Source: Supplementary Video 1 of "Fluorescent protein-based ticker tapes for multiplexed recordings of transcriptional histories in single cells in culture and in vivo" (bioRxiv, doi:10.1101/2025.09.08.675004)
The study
The authors develop a recorder based on iPAK4, an engineered protein (Pak4 kinase catalytic domain fused to the iBox of its inhibitor Inka1) already known to self-assemble into fibers inside cells. They tag it with fluorescent proteins, so that tagged protein made at different times can be incorporated along a fiber.

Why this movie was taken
It is part of the basic description of fiber growth kinetics. HEK293T cells were co-transfected with untagged iPAK4 (90% of plasmid by weight) and mGreenLantern-iPAK4 (10%), both under the constitutive CMV promoter. Green shows the tagged iPAK4; no promoter activity is being tested and no drug is mentioned. Single panel, Incucyte SX5 live imaging, one frame every 15 min for 48 h. The printed clock (h:min) runs from 00:00 to 48:00; imaging began 6 h after transfection. Scale bar 50 µm. Overall background brightness differs greatly between the first and last frames; the paper does not explain this, and display scaling may contribute.

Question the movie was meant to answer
When and where do iPAK4 assemblies appear, how do their shape and size change over time, and how much does this vary between cells?

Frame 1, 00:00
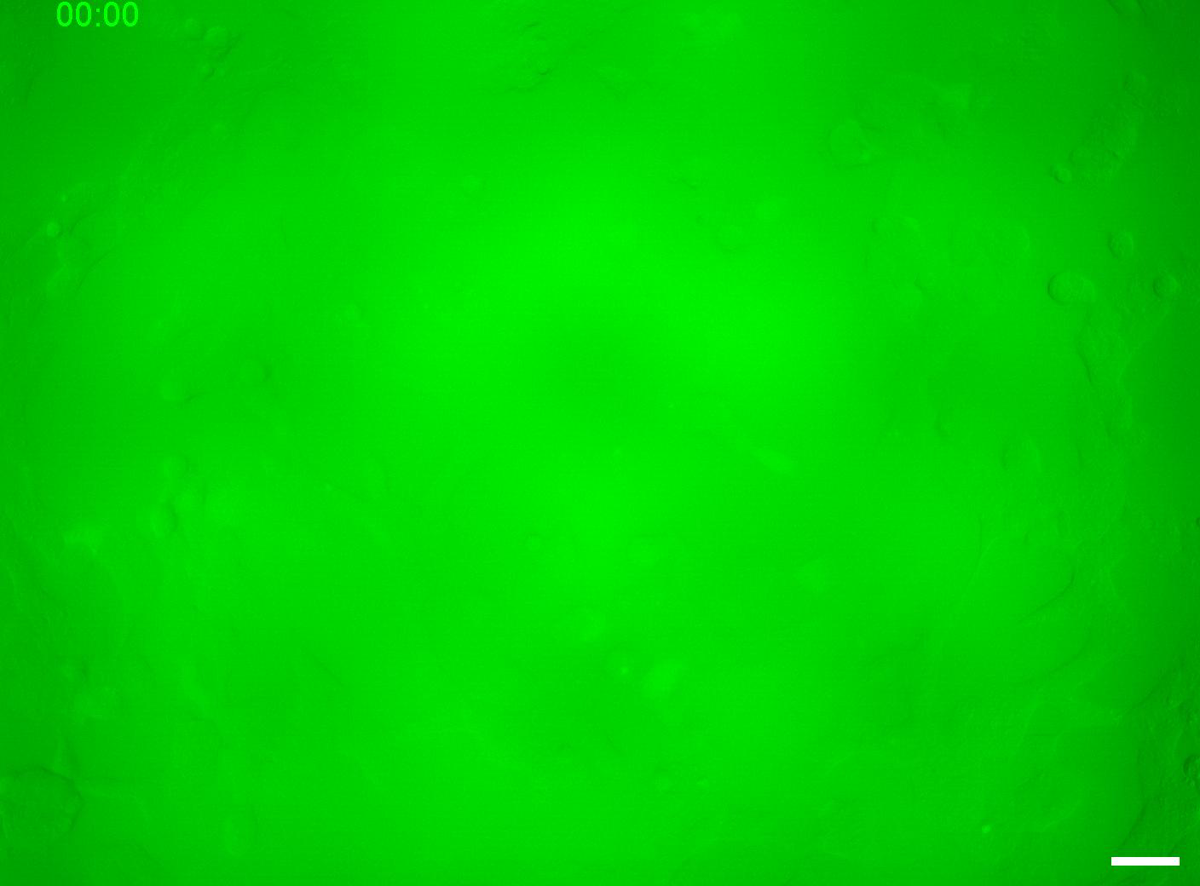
These HEK293T cells are becoming small protein factories. They carry two CMV-driven plasmids, one for untagged iPAK4 and one, at a tenth of the DNA, for mGreenLantern-iPAK4. The Pak4 catalytic domain binds the iBox of Inka1, and in earlier work this fusion packed into ordered fibers inside living cells. Assembly should need enough soluble protein to nucleate; after that, newly translated subunits can add to an existing fiber, which is what lets it store a record in time. The untagged majority probably spaces out the bulky fluorescent tags so that they disturb packing less. Because each cell takes up a different plasmid dose, nucleation time, fiber number and growth rate may all vary from cell to cell, and the movie follows that for 48 h.

At clock 00:00, 6 h after transfection, the system appears to be before visible assembly. Cell outlines are faint, and no cell contains a recognizable rod or fiber. A few small bright spots and hazy patches could be early expressers, but also rounded cells or debris. Some cells have probably begun translating iPAK4 without reaching the level needed to nucleate, though the high diffuse background could hide dim soluble protein or tiny assemblies, so absence is not proven.

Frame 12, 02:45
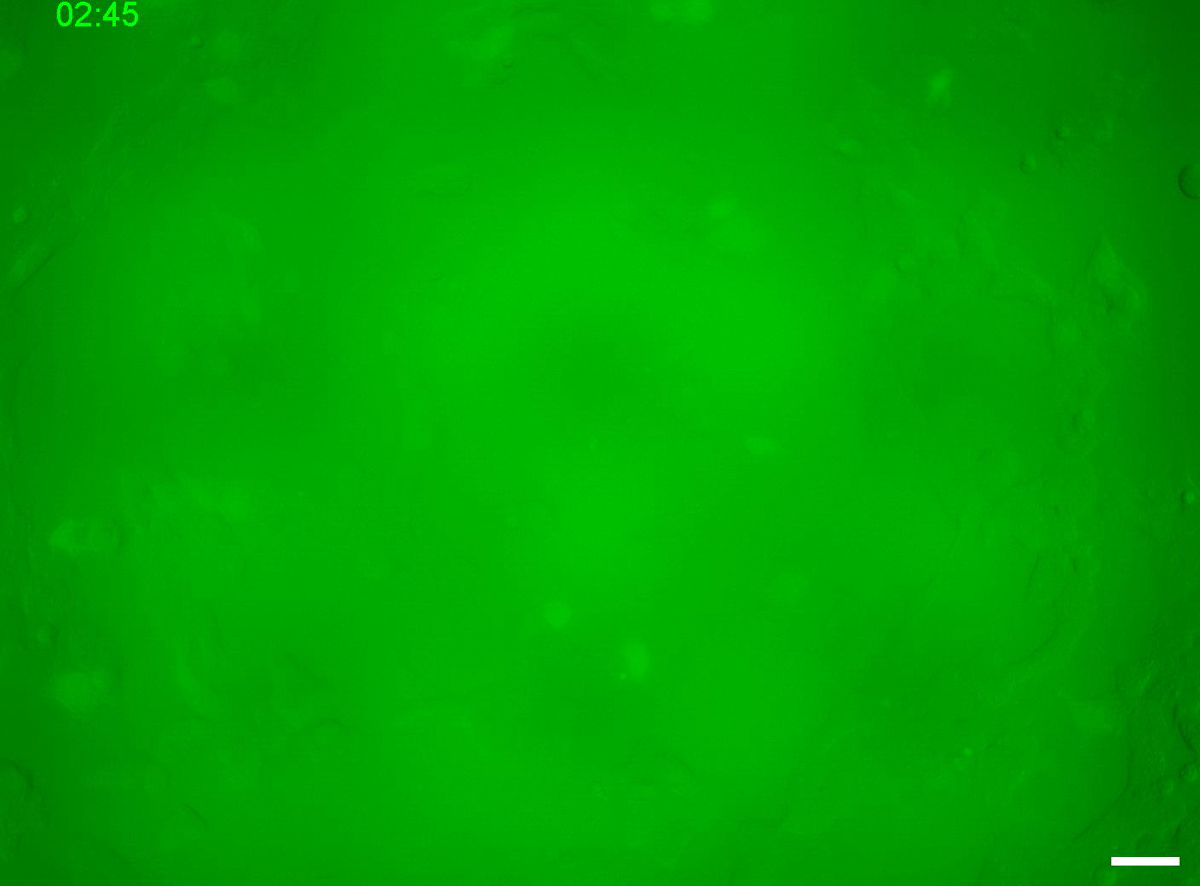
A scattered minority of cells now appears to be accumulating soluble mGreenLantern-iPAK4, while assembly into fibers is still not visible. At 02:45, 8.75 h after transfection, about ten cells stand out as soft, cell-sized patches, with no rod inside any of them. One cell near the upper right was barely detectable at the start and became steadily more distinct, as expected if translation of the tagged protein outpaces its loss. The falling background makes every cell easier to see, so some of this gain is contrast, but cells emerge unevenly, which probably reflects different plasmid doses and start times.

These cells are still mobile: one in the lower middle stretched out by about 01:00, then drew back into a compact shape. The tiny bright spot beside it has been there since 00:00 without lengthening, so it is more likely debris or a vesicle than a growing fiber. Most expressers are probably still below the concentration needed to nucleate, though fibers too small to resolve remain possible.

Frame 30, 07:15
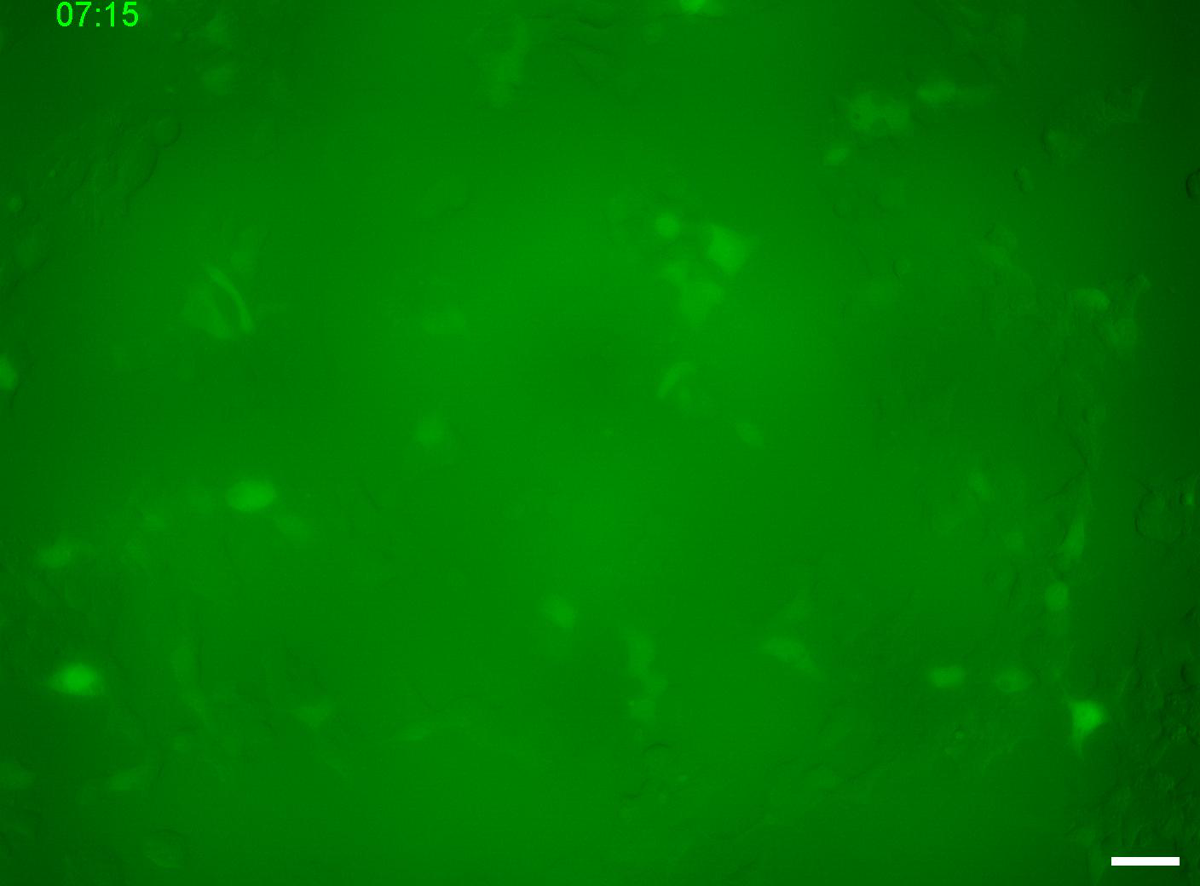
Soluble mGreenLantern-iPAK4 is building up in many more HEK293T cells, but most, and perhaps all, still hold it in a diffuse form. By 07:15, 13.25 h after transfection, more than twenty cells stand out. An oval cell at left-center was barely detectable at 02:45 and brightened steadily from about 03:30. It overtook a lower-middle cell that was already distinct and has stayed dim. The falling background raises contrast everywhere, but it would not by itself reorder cells this way, so expression rates or start times probably differ, as expected from unequal plasmid uptake.

The brightest cells, including one at lower left, are filled smoothly with no rod, so their soluble pool has probably not yet nucleated a resolvable fiber. One possible exception is a curved streak at upper left, which sharpened from about 04:15. At roughly 50 µm long and several µm wide, it could be a thin, stretched cell or a cell margin as easily as a fiber. Further growth or bending would help to decide.

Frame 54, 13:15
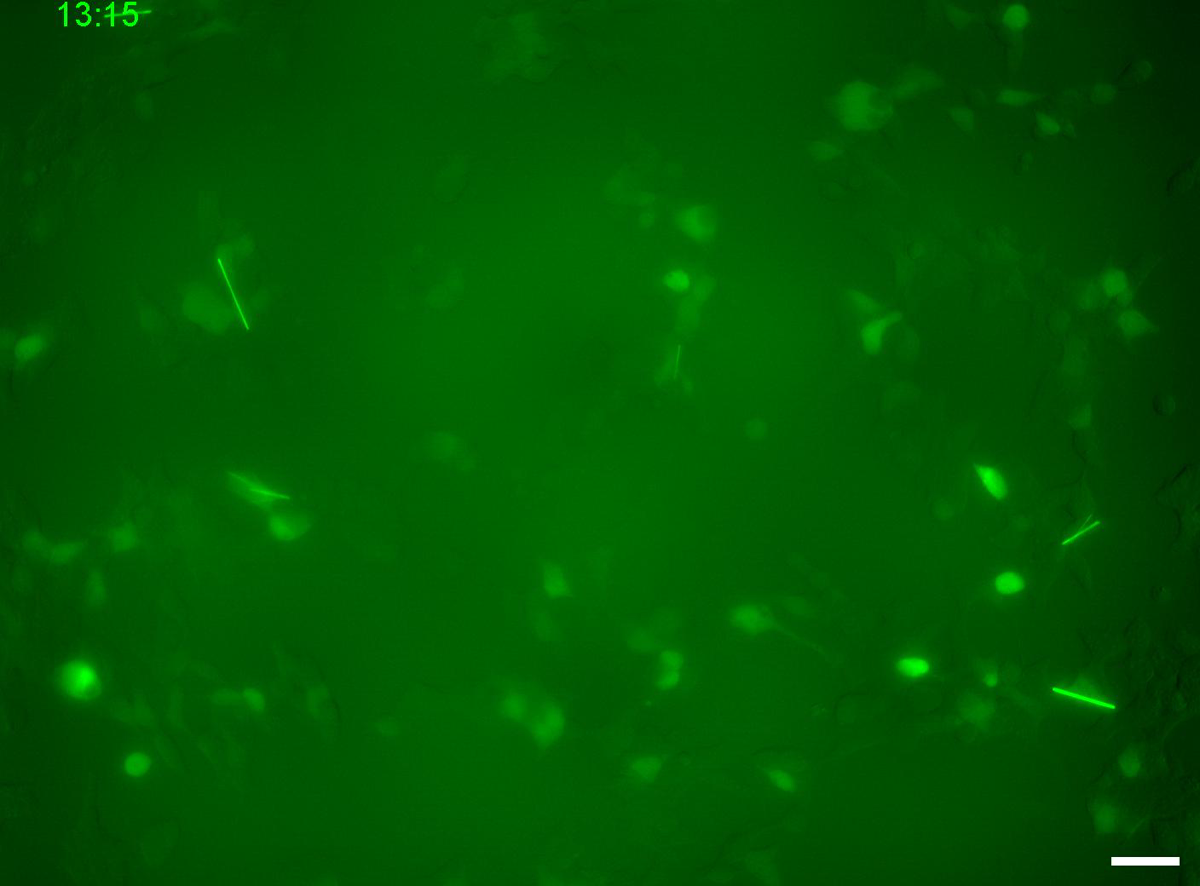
Soluble iPAK4 has now begun crystallizing into straight, stiff fibers. Nucleation looks like the slow step: the lower-right cell was diffuse at 08:15, held a rod of about 35 µm at 09:15, then added only 10-15 µm over the next four hours. The cell's haze faded as the rod appeared, so the fiber probably consumed a stored, supersaturated pool, leaving later growth to depend largely on new translation.

The left-center oval cell was still diffuse at 12:15 but fibrous by 13:15, while the cell near the right edge formed several crossed fibers by 11:15, suggesting multiple nucleations. A straight rod replaced the upper-left curved streak by 11:15, so that streak was probably a thin expressing cell.

Brightness alone does not predict assembly: the very bright lower-left cell remains smooth, while a dim central cell holds a thin fiber. Chance nucleation could explain this, as could varying shares of unseen untagged iPAK4.

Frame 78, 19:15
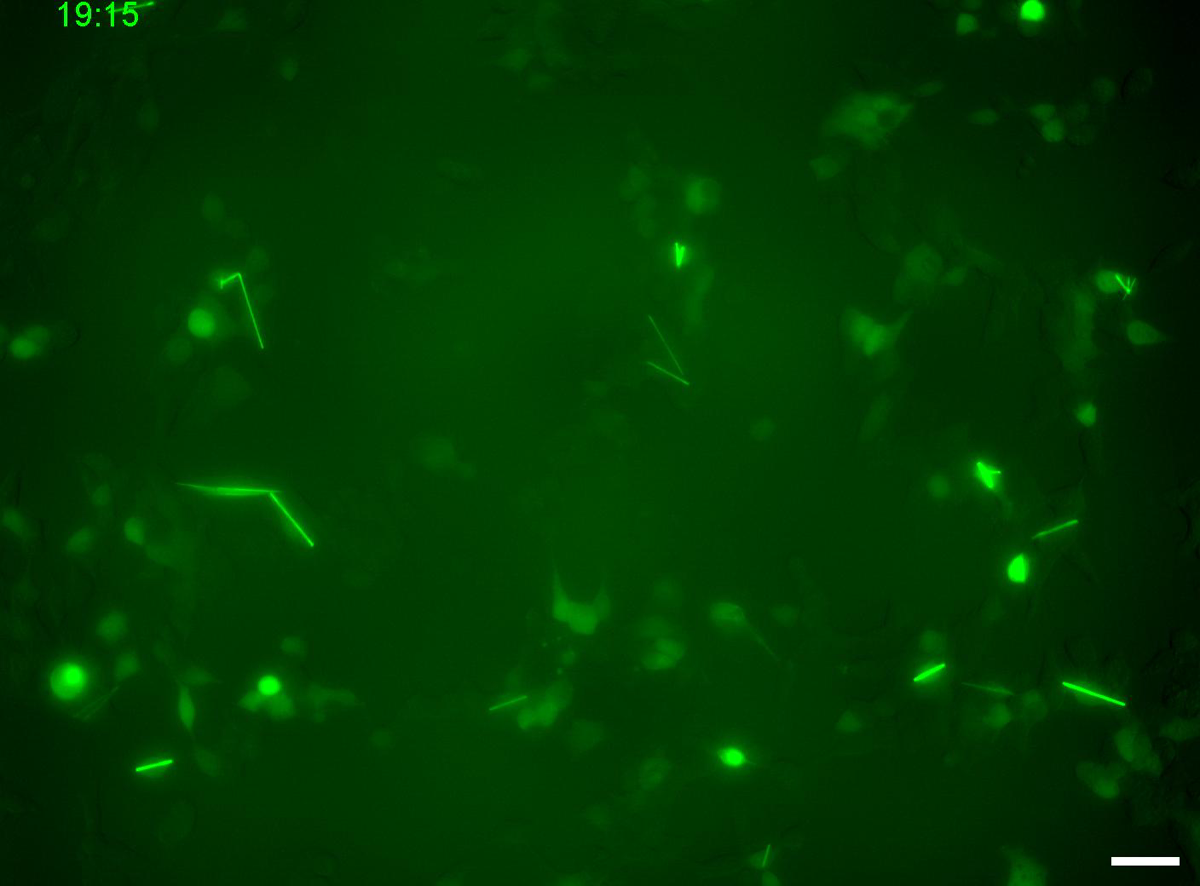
Nucleation is spreading cell by cell, while some older fibers have already stopped lengthening. The bright oval cell at lower right was smooth at 13:15 and held a stubby rod by 14:15; a small lower-left cell formed one by 17:15, and the cell beneath the left-center fiber went from diffuse to a 35 µm rod by 17:15, then about 48 µm by 19:15. In contrast, the lower-right and upper-left fibers stayed near 47 and 55 µm for six hours. Dwindling soluble subunits or membrane resistance at the tips could halt elongation, though thickening may continue.

Fiber form also differs: the dim central cell grew two long, thin fibers, whereas several bright cells contain short, clustered ones, probably because higher supersaturation seeds more nuclei. One bright cell near the right turned angular, as if pushed outward from within. The right-edge cell's crossed fibers now lie nearly parallel, perhaps bundled as the cell squeezed them together. The very bright lower-left cell still has no rod.

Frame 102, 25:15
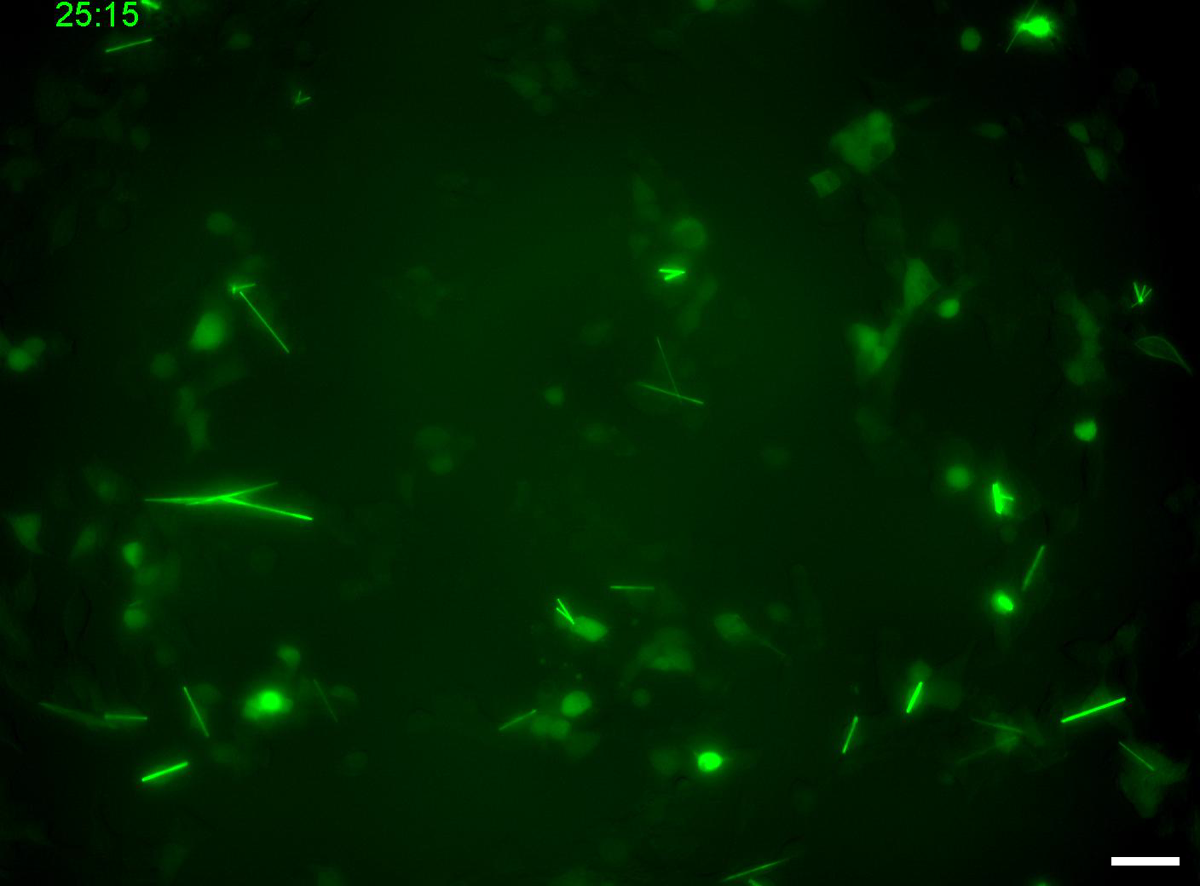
Nucleation continues in new cells, and each event again opens with a fast burst. A spindle-shaped cell at lower left was diffuse at 19:45; by 20:00 a short rod lay in its thin process, outside the cell body. The rod measured about 31 µm at 20:15 and 38 µm at 20:30, then only about 42 µm by 25:15. The cell body dimmed and drew up against it, consistent with rapid use of a stored soluble pool. Such a place points to cytoplasmic nucleation, as reported for Pak4-Inka1 crystals [PMC4674680]. One of two adjoining bright cells at lower center and the bright top-right cell stayed diffuse until 24:15, then showed several fibers by 25:15. The angular cell near the right resolved into a cell holding one stubby rod by about 21:15.

Elongation need not stop early: the long left-center fiber grew from about 75 to nearly 100 µm and its neighbor from 48 to about 70 µm, so these cells probably keep supplying subunits. The lower-right fiber stayed near 50 µm but swung around, and the right-edge fibers swung together as one parallel bundle; both are rigid bodies probably turned by cell movement.

The very bright lower-left cell, never visibly fibrous, vanished between 24:45 and 25:00. It probably lysed or detached; the neighboring fibers were already there, so they are not its remnants.

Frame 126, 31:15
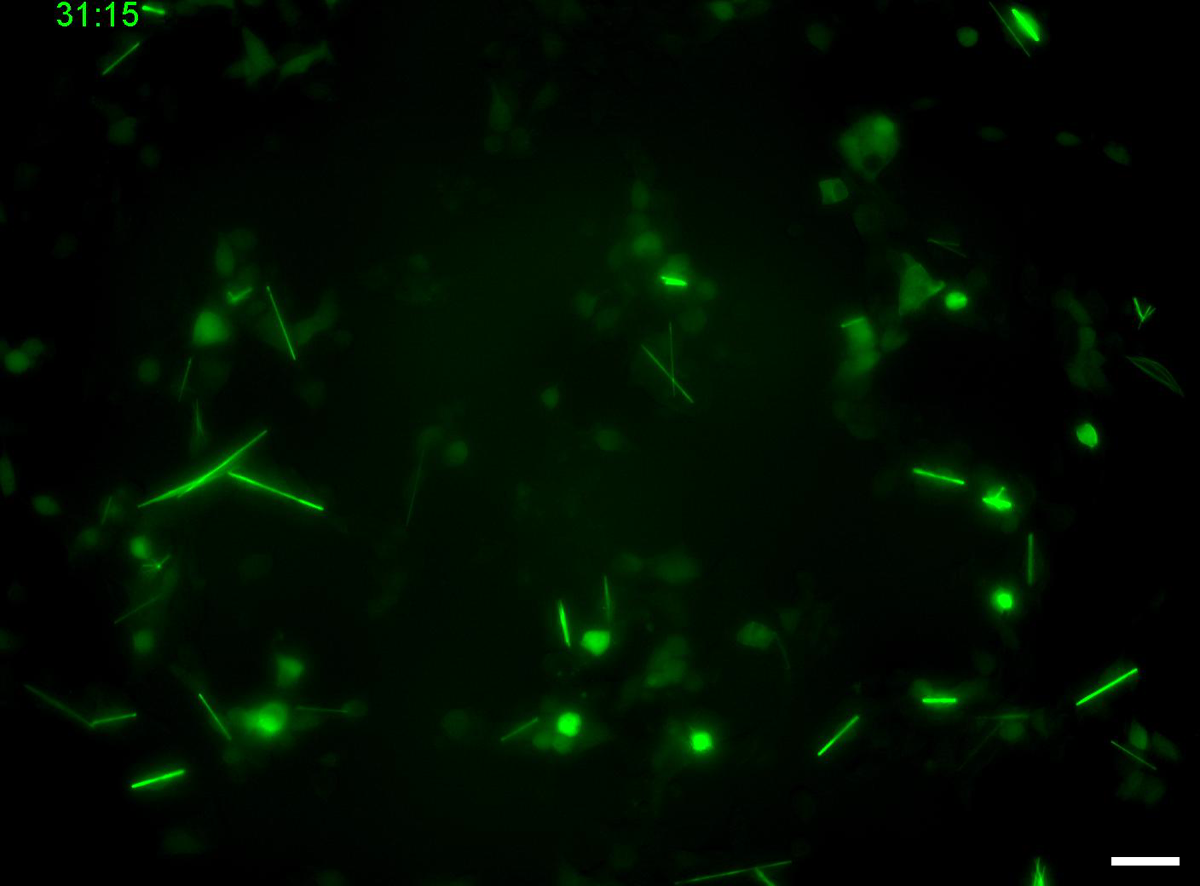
Nucleation still recruits new cells, while some older fibers are now rearranging. A right-side cell, diffuse at 26:45, held a rod of about 20 µm by 27:00 that reached about 30 µm an hour later and only some 37 µm by 31:15, while its haze disappeared: again a burst that drains the soluble pool. Dim cells assemble too. A faint spindle-shaped cell between left-center and the middle held a thin fiber of about 30 µm by 30:00 and 60 µm by 31:15, and its left-side neighbors gained thin fibers and a small star-like cluster. Yet several very bright, rounded cells remain smooth, so abundant soluble protein alone does not set the moment of nucleation.

Separate fibers can draw together. The splayed pair at lower center closed into one spindle by 28:15, and most of the top-right cell's fibers became a thick bundle as its diffuse signal cleared. Cell tension probably aligns them, perhaps helped by side-to-side packing.

The two left-center fibers, which nucleated in neighboring cells, crossed for hours and have now swung apart as rods of about 111 and 77 µm. The longer one grew until about 28:45 and then held its length; its staggered ends suggest several parallel fibers. The lower-right fiber is near 52 µm.

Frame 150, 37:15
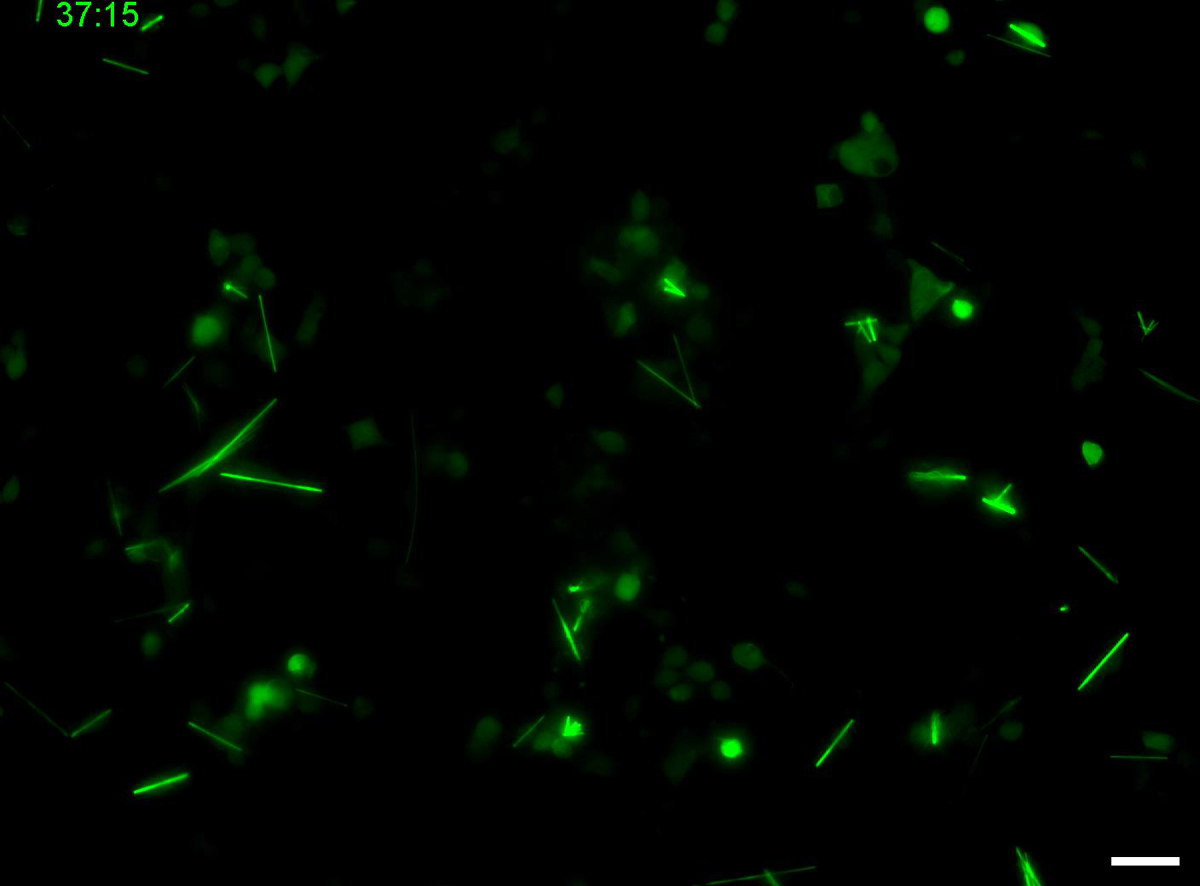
Bright cells that had stayed diffuse for many hours are now nucleating, so a large soluble pool delays assembly in some cells without preventing it. At lower center, one bright cell pushed out a rod at 32:00 and was mostly fiber by 34:15. Its very bright neighbor, smooth until 33:00, holds a cluster of short fibers by 34:15, probably because many nuclei competed for the same subunits. A right-side group with one short rod gained several more. Another bright, rounded cell nearby stayed smooth.

The opposite pattern appears in a dim cell: its single thin fiber, about 60 µm at 31:15, lengthened steadily to about 115 µm, or roughly 9 µm per hour, and bowed as it did so. With no visible large pool to exhaust, its growth was probably fed by continuing translation into one nucleus.

The bright right-side cell that held a stubby rod shrank between 34:15 and 35:45, probably through death or detachment. A bar about 11 µm long stayed visible after its haze was gone, probably the bare fiber, and then moved off as a speck.

The right-side cell with the 40 µm rod has regained a feathery haze, so its pool was not permanently drained; new translation may be seeding thin fibers beside the rod. The older long rods remain near 111 and 77 µm.

